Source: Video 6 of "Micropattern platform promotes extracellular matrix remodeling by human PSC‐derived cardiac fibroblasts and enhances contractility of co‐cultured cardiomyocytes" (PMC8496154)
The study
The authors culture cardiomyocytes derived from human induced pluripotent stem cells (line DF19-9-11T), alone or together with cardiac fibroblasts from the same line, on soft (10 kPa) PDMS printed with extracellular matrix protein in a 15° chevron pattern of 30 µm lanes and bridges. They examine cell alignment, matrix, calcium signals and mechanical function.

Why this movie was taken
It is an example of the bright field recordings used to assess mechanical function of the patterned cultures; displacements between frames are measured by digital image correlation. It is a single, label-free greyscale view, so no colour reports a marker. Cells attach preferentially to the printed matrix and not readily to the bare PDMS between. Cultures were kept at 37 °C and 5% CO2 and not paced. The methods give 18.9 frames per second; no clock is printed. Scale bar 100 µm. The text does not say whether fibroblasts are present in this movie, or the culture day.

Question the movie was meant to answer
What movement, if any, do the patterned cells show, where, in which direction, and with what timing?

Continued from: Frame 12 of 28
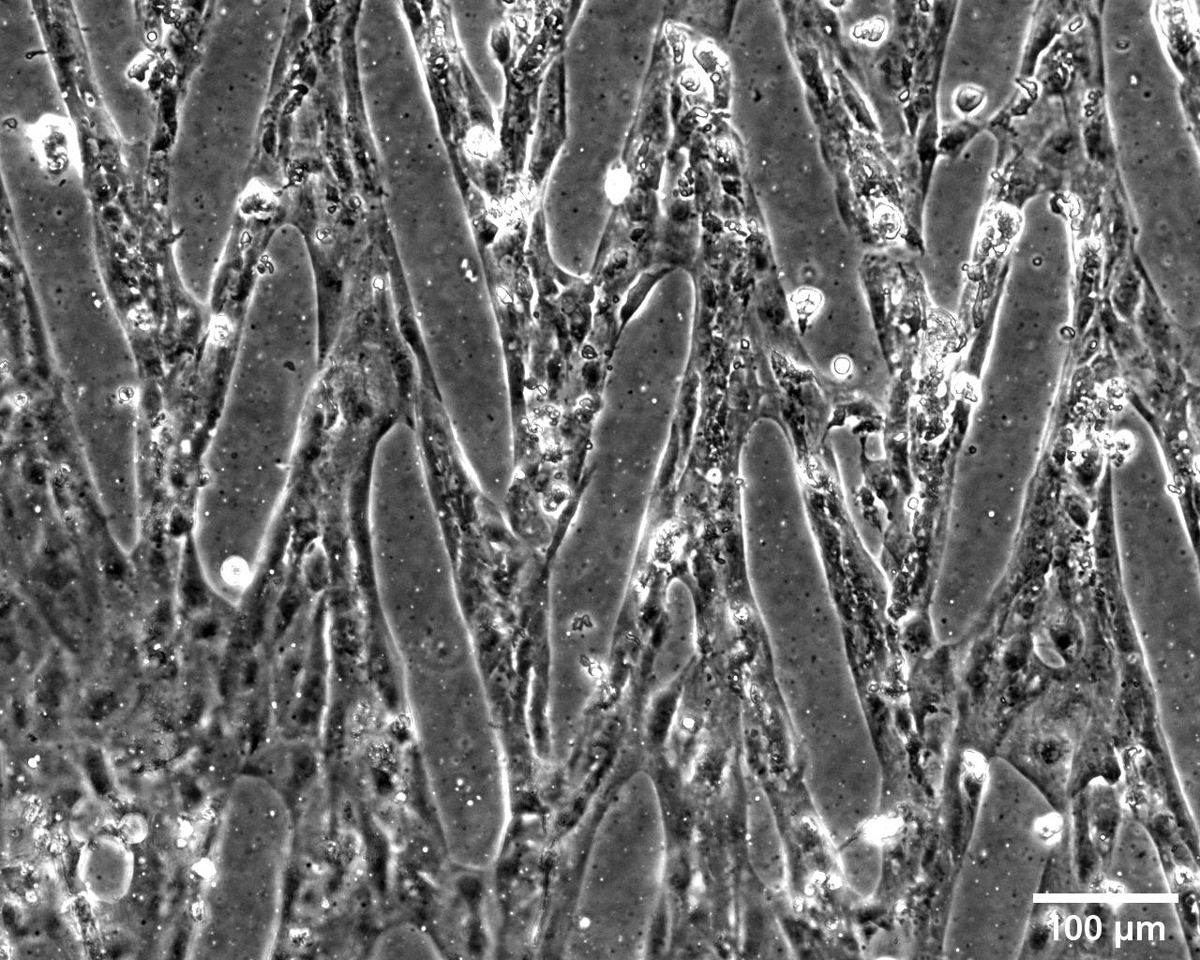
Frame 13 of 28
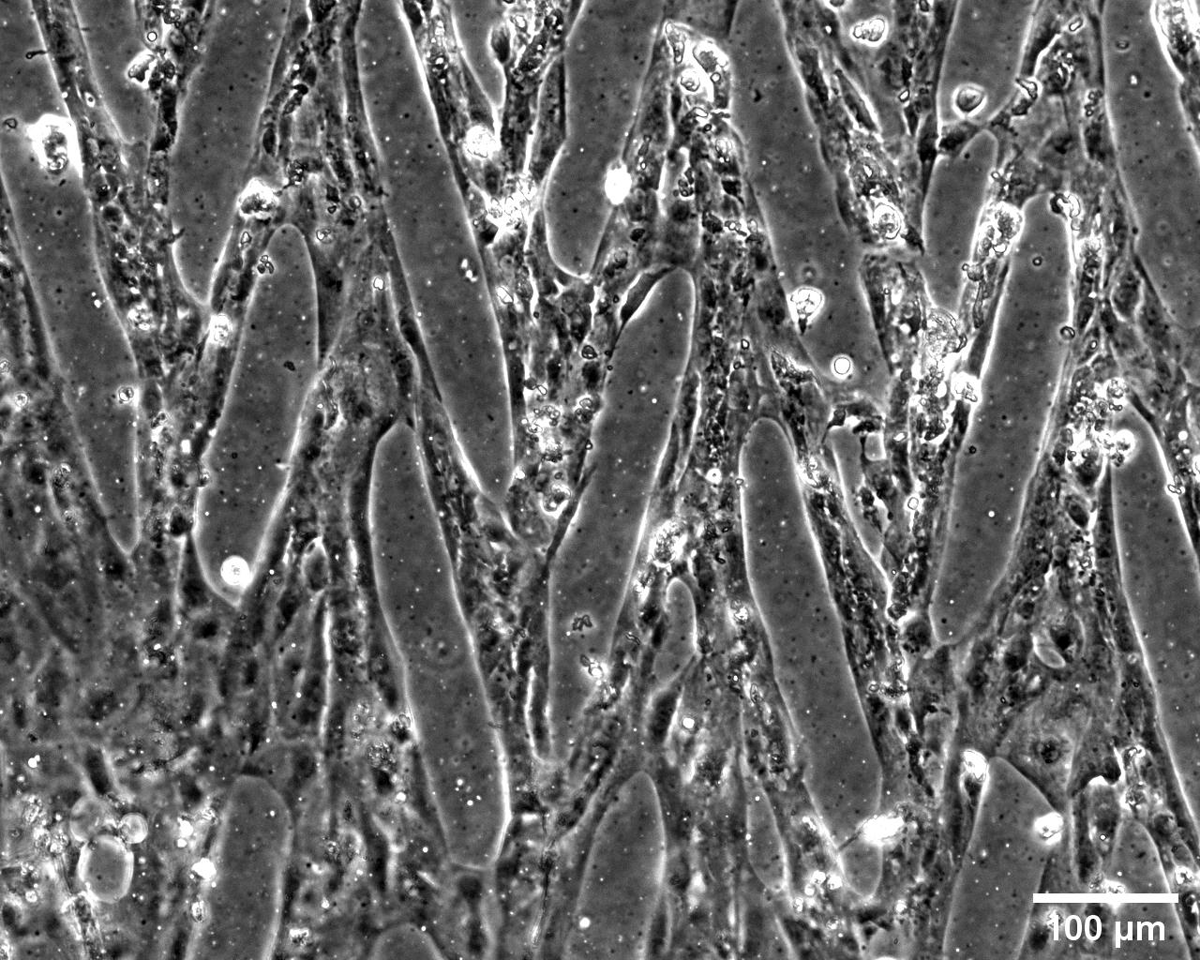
The tissue holds the crest of the contraction, with no net shortening or relaxation over this interval. Cells at the upper-left island tip, the left-central junction, the top of the central lane and the lower-left sheet stay displaced by the same amount, and the bare PDMS remains nearly still.

If the frames are consecutive, the tissue has been close to its greatest displacement since about frame 10, or roughly 160 ms. This stillness is therefore tension held near its maximum rather than rest. New crossbridge attachment and detachment are probably in balance while the elastic load of the neighbours, matrix and substrate resists further shortening. In isolated stem-cell-derived cardiomyocytes, the pause between contraction and relaxation was only 0 to 30 ms [PMC3984432]. A flatter crest in a joined tissue could reflect cells that peak at slightly different moments, or the coarse frame interval. The next expected change is a movement back toward the starting positions.

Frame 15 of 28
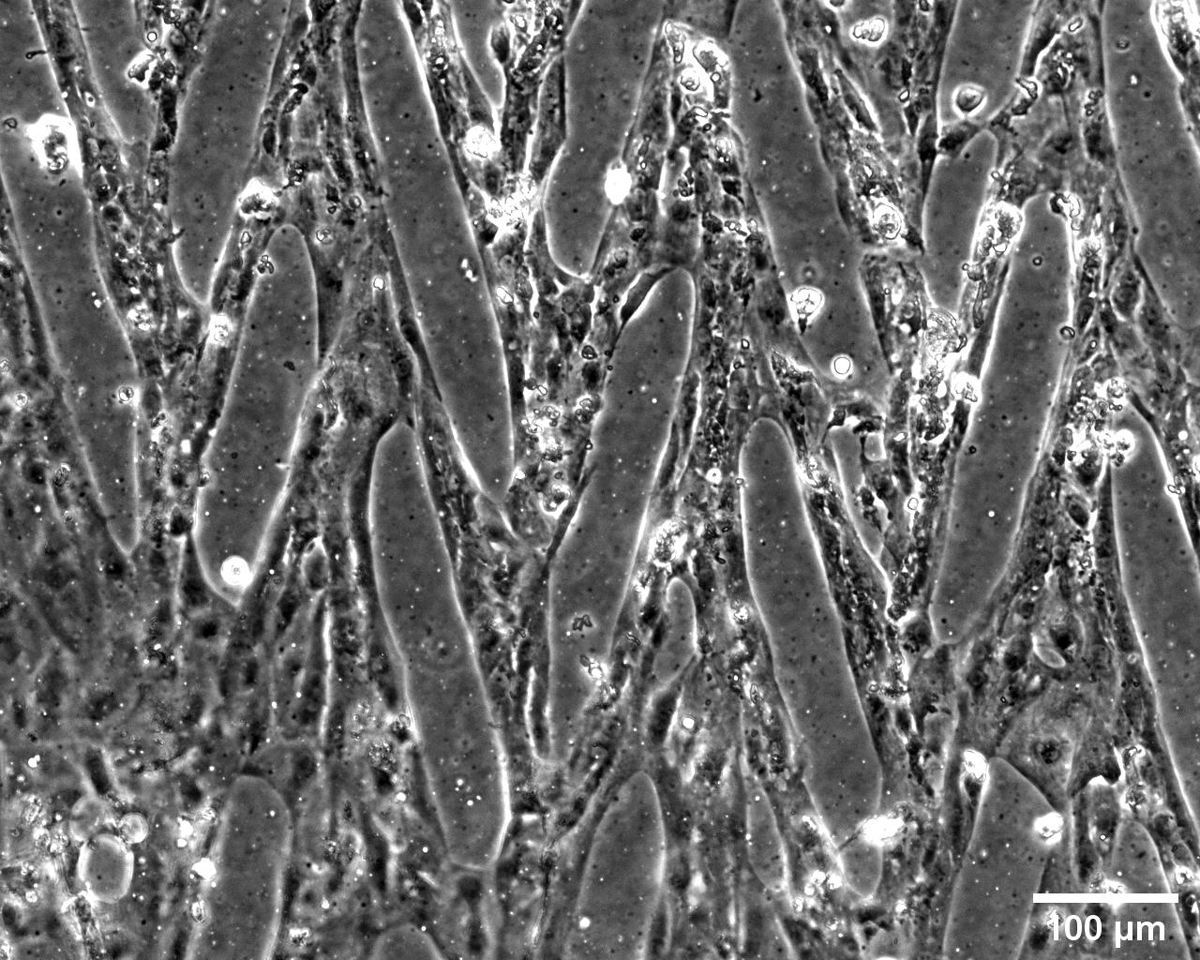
The tissue has begun to relax. Cells keep almost their full displacement through frame 14, and by frame 15 they have fallen back about a tenth of the way to their starting positions. The change is small but general. The lower-left sheet, where the cell bodies alter slightly, is moving back with the rest rather than starting a new pull. The left-central junction retreats the most clearly, while the bare PDMS holds still.

If the frames are consecutive, this comes about 0.5 s after the last still frame and 105 to 160 ms after the crest. Calcium is probably now being returned to the sarcoplasmic reticulum and extruded, so fewer crossbridges reattach. The stretched neighbours, matrix and soft substrate can then pull the cells back out. If this is relaxation, the return should speed up along the same paths.

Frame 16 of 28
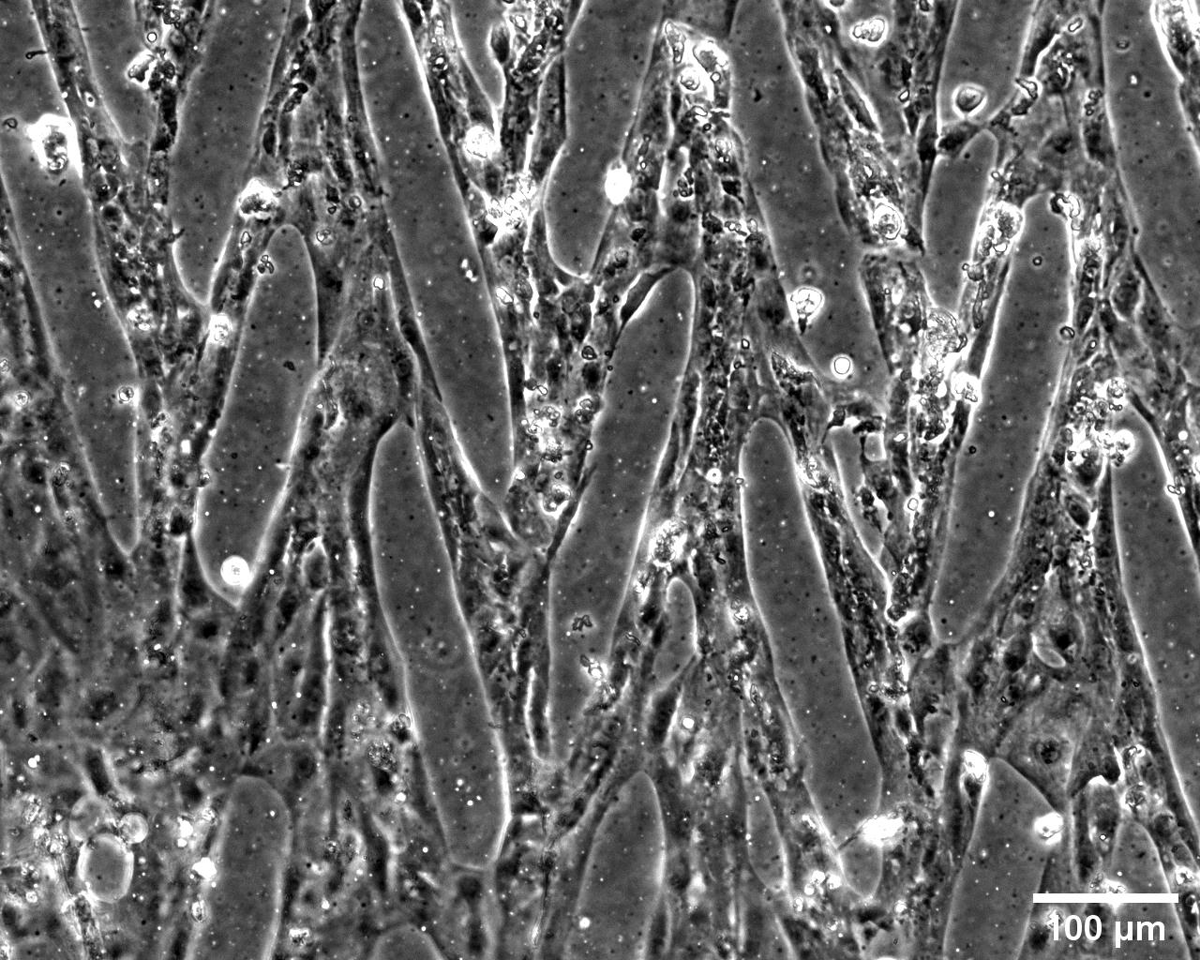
The tissue is relaxing and the return is gathering speed. About three quarters of the peak displacement remains. In the right-hand lanes, the cells at the V-shaped junction and the spread cells with visible nuclei below it slip back slightly toward their starting positions. The left-central junction and the cells around the small gap right of centre do so more clearly.

If the frames are consecutive, this is about 53 ms after the first detectable return. The pattern retraces the contraction in reverse, as expected when crossbridges detach and the elastic energy stored in cells, matrix and substrate is released. The broad, flat cells at the right could be fibroblasts or spread myocytes. Their movement does not decide between these, because non-contracting cells joined to myocytes would be carried along passively.

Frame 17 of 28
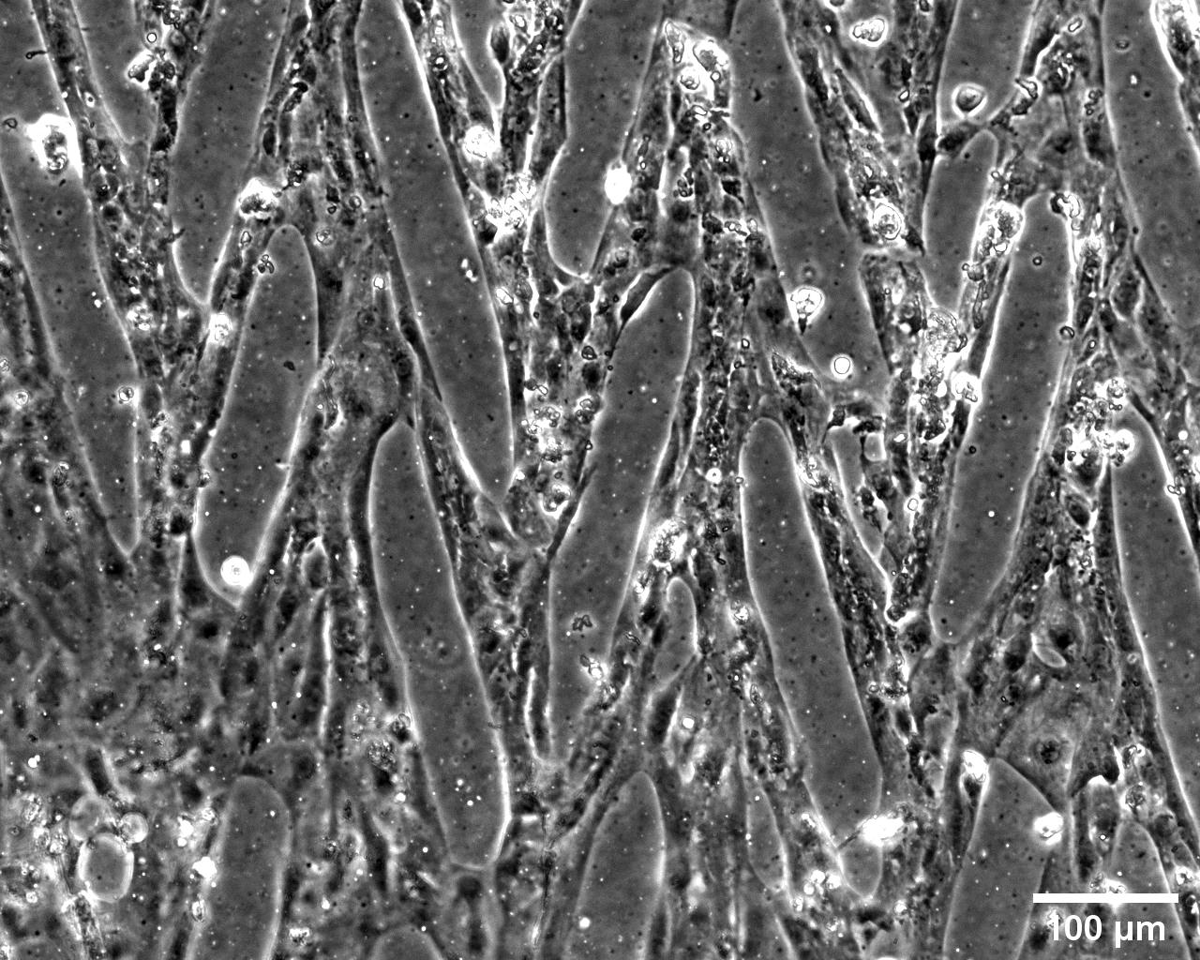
The tissue relaxes at about its fastest. Little more than half of the peak displacement is left, and cells in every part of the field are moving back. The displaced and smoothed strands deep in the lower-left sheet are part of this return. They move back downward, opposite to their shift in the contraction. The island tip with its rounded cell and the bare PDMS barely move, so the change belongs to the cell layer.

If the frames are consecutive, the tissue has taken about 0.2 s from the end of the crest to give up nearly half of its shortening. Falling calcium is probably releasing thin filaments faster than new crossbridges form, and the stretched surroundings pull the cells long again. Relaxation runs at a similar stage everywhere, with some areas a frame or so behind others, so the whole joined network probably shared one activation.

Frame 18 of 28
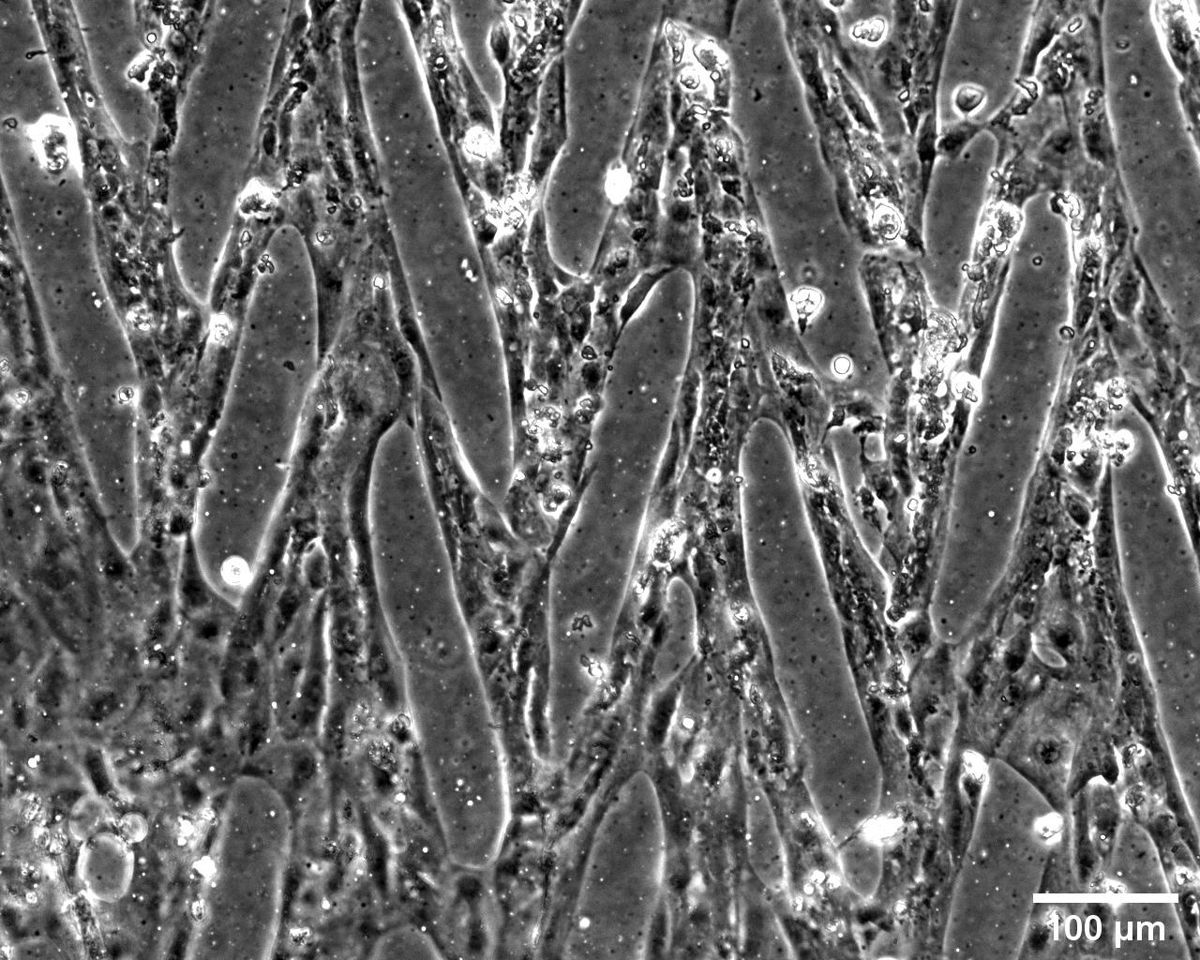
The tissue keeps relaxing, and about two fifths of the peak displacement remains. The left-central junction has returned most of the way, whereas the central lanes around the bare island tip and the upper-left junction lag behind it. Specks on the bare PDMS stay in place throughout.

If the frames are consecutive, displacement stayed above half of its peak for roughly half a second, from about frame 7 to between frames 17 and 18. The lanes that lag may hold cells with slower calcium removal, or may be held by neighbours that are still tense; the movement alone cannot separate these. No new pull appears, so the change seen in the lower-left sheet in the preceding frame was part of this same return.

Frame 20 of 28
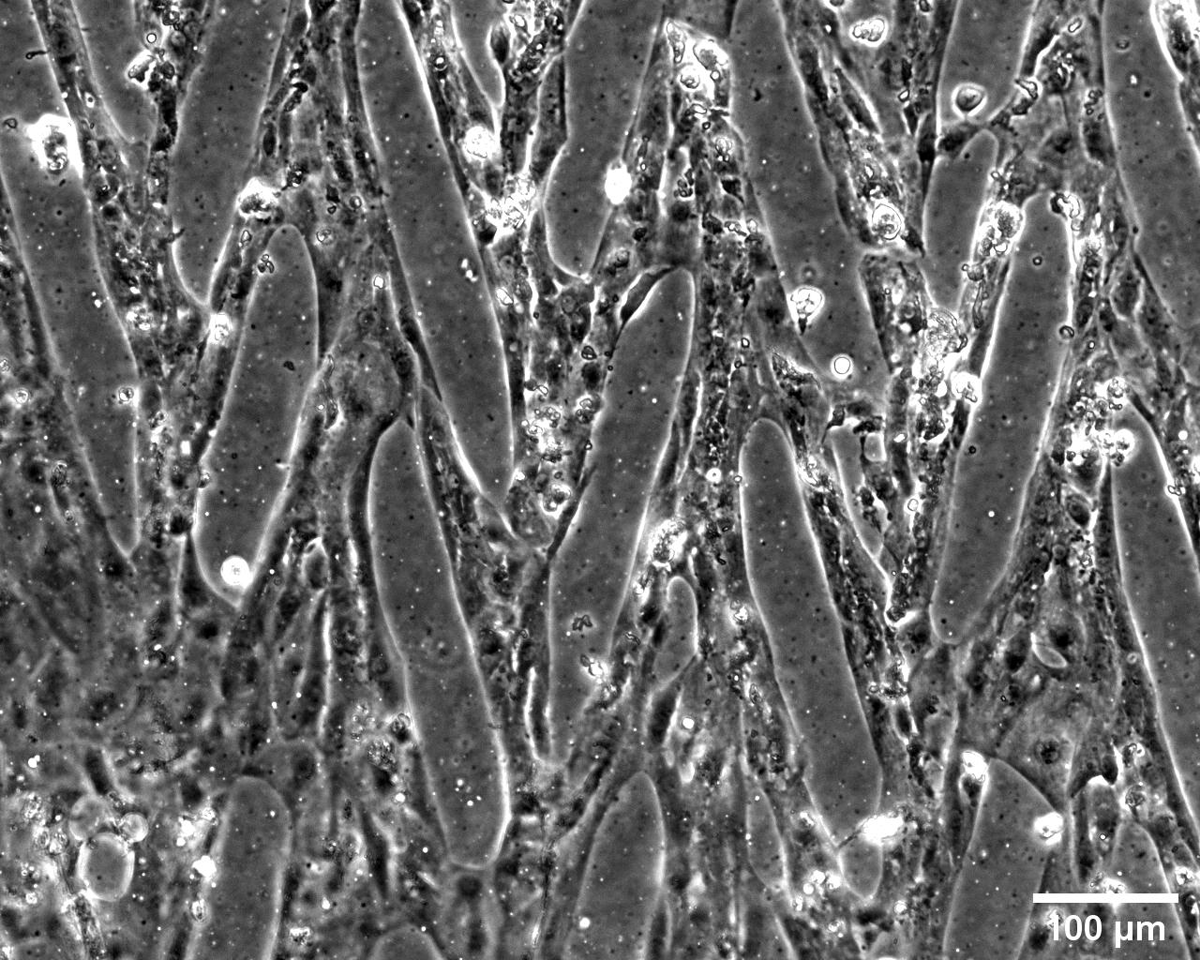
The tissue completes most of its relaxation over frames 19 and 20, and only about a fifth of the peak displacement remains. In the upper-right lanes, the cells bridging the end of the bare island and the dark cells around the small gap move back toward the places they held in the first frames. The lower-left sheet does the same.

If the frames are consecutive, the fall from near the crest to this point has taken about 0.27 s, longer than the rise of about 0.18 s between the same fractions. A slower fall than rise is usual for these cells: single stem-cell-derived cardiomyocytes took about 160 to 450 ms to contract and 200 to 610 ms to relax [PMC3984432]. The slowing return probably reflects the last calcium being cleared, together with viscous recoil of the cells and matrix. The cycle of still, displaced and nearly restored positions identifies this as one beat.

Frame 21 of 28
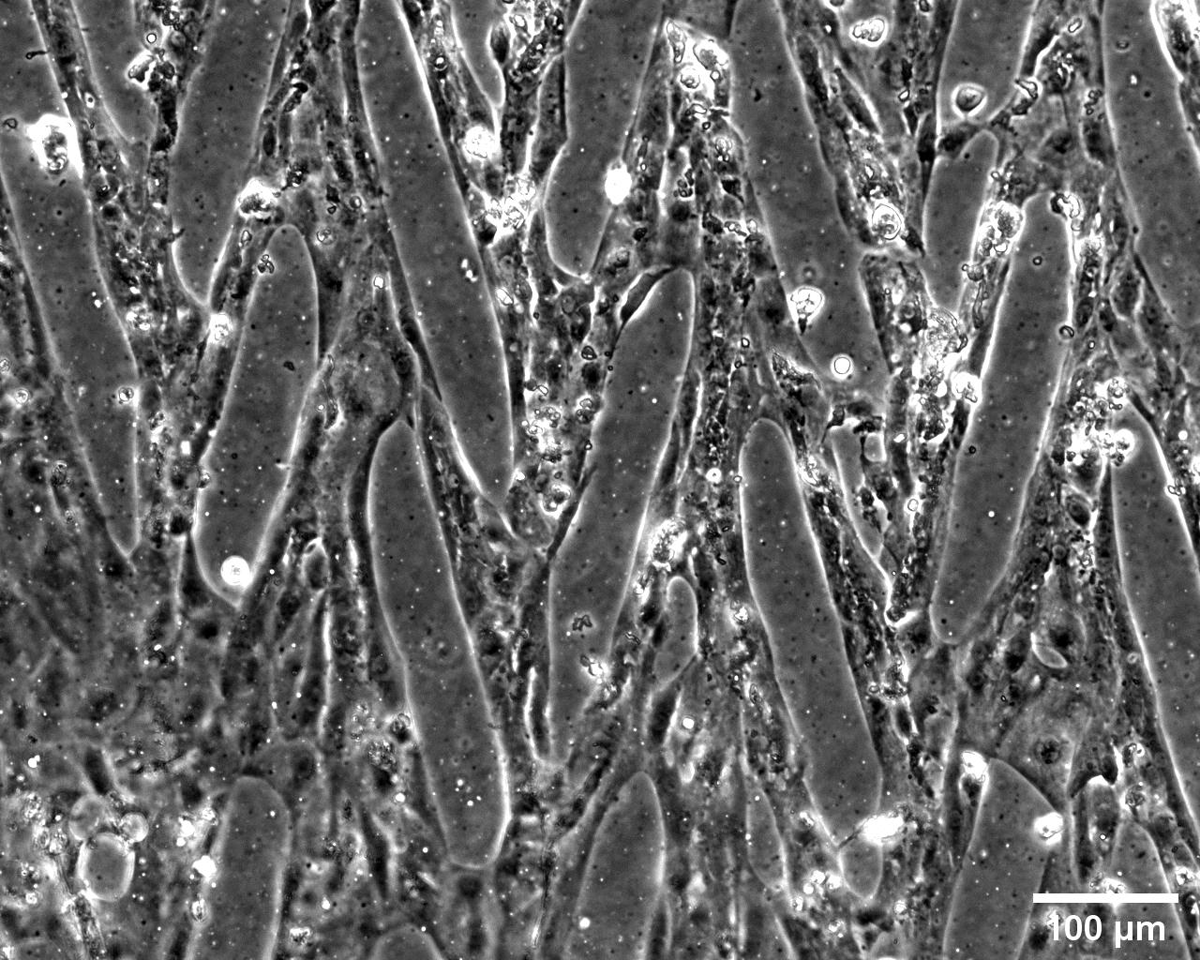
The tissue is close to its resting shape, with only a slow tail of relaxation left. Any movement in this single interval is near the limit of detection, and less than a fifth of the peak displacement remains. In the upper-right lanes, the cells bridging the end of the bare island and those spanning the small gap sit almost where they began.

If the frames are consecutive, about 0.8 s have passed since the last still frame before the beat. Cytosolic calcium is probably again low and few crossbridges remain attached, so the positions are set mainly by adhesion and by elastic recoil of the cells and matrix. The small displacement that is left could be residual tension or slow recoil. The return of the cells to nearly their first positions shows that the opening frames were the relaxed state.

